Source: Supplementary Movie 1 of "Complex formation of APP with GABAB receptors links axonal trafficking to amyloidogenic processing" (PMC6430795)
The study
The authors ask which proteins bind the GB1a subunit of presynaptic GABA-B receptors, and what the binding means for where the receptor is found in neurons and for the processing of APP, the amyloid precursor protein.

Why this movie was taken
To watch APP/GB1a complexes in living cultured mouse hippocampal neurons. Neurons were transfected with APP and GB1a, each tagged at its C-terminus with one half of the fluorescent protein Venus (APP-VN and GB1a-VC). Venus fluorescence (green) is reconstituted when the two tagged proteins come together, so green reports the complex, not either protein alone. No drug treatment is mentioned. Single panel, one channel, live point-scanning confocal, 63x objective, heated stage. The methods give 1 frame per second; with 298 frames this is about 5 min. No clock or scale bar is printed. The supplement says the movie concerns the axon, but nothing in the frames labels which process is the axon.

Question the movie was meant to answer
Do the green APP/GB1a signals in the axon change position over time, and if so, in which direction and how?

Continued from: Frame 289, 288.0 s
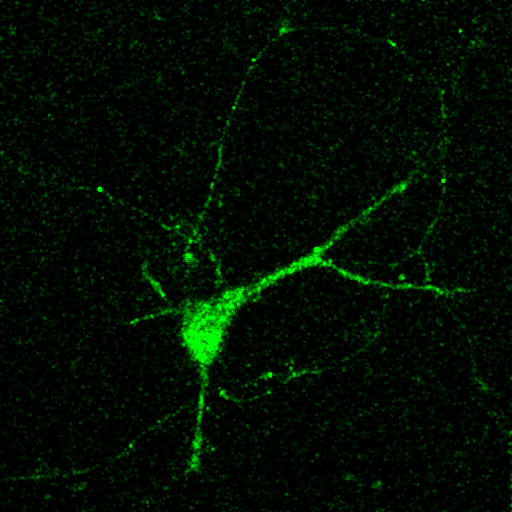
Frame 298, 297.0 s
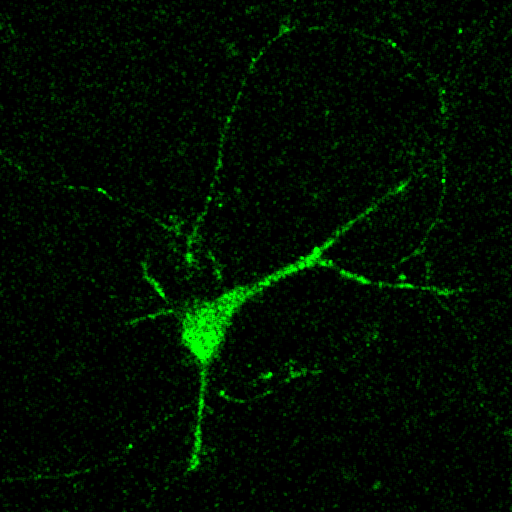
One carrier is still travelling as the movie ends, while the rest have stopped. The second carrier on the soma-side arm advances a further 3-4 µm toward the cluster in 9 s, about 0.4 µm/s (soma taken as about 15 µm); the faint bead that appears nearer the cluster is this carrier. The outer carrier stays within 1 µm of its 288 s position, and the carrier beyond the lower dendrite remains paused. The deeper cluster spot keeps its place, so the first carrier's complex has probably been retained there.

The descending process now bends clearly toward the thick branch's fork while its twig to the side branch and the arc's extension fade. This modestly favours an origin at that dendrite, which would make the loop traffic anterograde, but the cluster also has thin links toward the primary dendrite.

Overall, several APP/GB1a complexes travelled along the probable axon in one direction in pulls and pauses, from near standstill to about 0.7 µm/s if the soma is about 15 µm wide, while others stayed fixed. Motor-driven vesicles or endosomes fit best; anterograde versus retrograde, and which motor, are not decided by these frames.

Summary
The neuron makes APP and GB1a in its soma. Where the tagged proteins pair, Venus marks the complex: densely in the soma and dendrite-like branches, sparsely as puncta along a thin, looping probable axon.

One bright carrier moves for nearly the whole movie. It starts on the top of the loop at 0 s, reaches the tuft by about 49 s, pauses to about 60 s, and then follows the soma-side arm. It nearly stops at about 127-165 s, runs again, enters the short-process cluster by 261 s, and merges with a fixed spot there at about 278 s. That is roughly 86 µm at 0.3 µm/s on average, if the soma is 15 µm wide. Fainter carriers follow the same route: one climbs the descending stretch (0-36 s, and probably again 62-104 s), one reaches the far bend (about 215-270 s), and one leaves the tuft at about 220 s and is still moving at the end. On other neurites, one carrier moves inward from the field's edge after about 120 s, one moves about 30 µm toward the lower dendrite (about 95-270 s), and a pair leaves the cluster for the primary dendrite (36-80 s). Puncta at the far bend and on the descending stretch stay fixed.

Motor-driven vesicles or endosomes under intermittent pull fit best, with fixed puncta held at boutons or other stable sites. The broad, reversible dimming was mostly focus change.

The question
Yes, the complexes change position. Every carrier that could be followed on the loop went the same way: up the descending stretch, past the far bend and tuft, and down the arm to the cluster. The main one never clearly reversed. It moved in pulls and pauses, from near standstill to about 0.7 µm/s (assumed scale). The field shifted only about 1 µm over the movie, so drift does not explain this.

Whether this is anterograde rests on the axon's root. A thin thread runs from the fork of the thick branch to the lower end of the descending process, and if the axon arises there the loop traffic is anterograde. The legend calls the complexes anterograde, which fits this route. The frames alone do not prove it, because the cluster near the soma also has a thin link to the primary dendrite. The axon itself is not labelled. In other hippocampal axons, GB1a puncta move both ways (PMC3428321), so the one-way traffic here is notable but comes from a few carriers in one cell.

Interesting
1. Moving carriers meet fixed puncta: the main carrier merges with the cluster spot at about 278 s and a fainter one with the far-bend punctum at about 270 s, while others pass a fixed spot and go on. The meetings are fairly sure; delivery of complex is a guess. Co-imaging with synaptophysin and endosome markers, plus photobleaching of the fixed sites, would test it.

2. The carrier on the arm alternates slow phases and runs. Opposed motors or tethers could cause this. Its signal stretches at about 202 and 210 s, but it is then crossing a fixed bead, so overlap is the likelier cause. Its mean pace is below that reported for APP vesicles (about 1.6 µm/s outward, 0.8 µm/s inward, PMC6896704) and above the commonest speed of axonal GB1a (0.1-0.2 µm/s, PMC3428321). Pairing may slow APP, or overexpression may. Tracking APP alone and the complex in the same axon, with acute kinesin-1 or dynein inhibition, would help.

3. The pair that leaves the cluster goes to the primary dendrite, and one faint punctum then seems to creep along its edge toward the fork. A single thin fibre might thus run along the dendrite, leave at the fork and feed the loop. Confidence is low because the dendrite's brightness hides it. An axon-initial-segment marker and a cell-filling dye would show the root and settle the polarity.

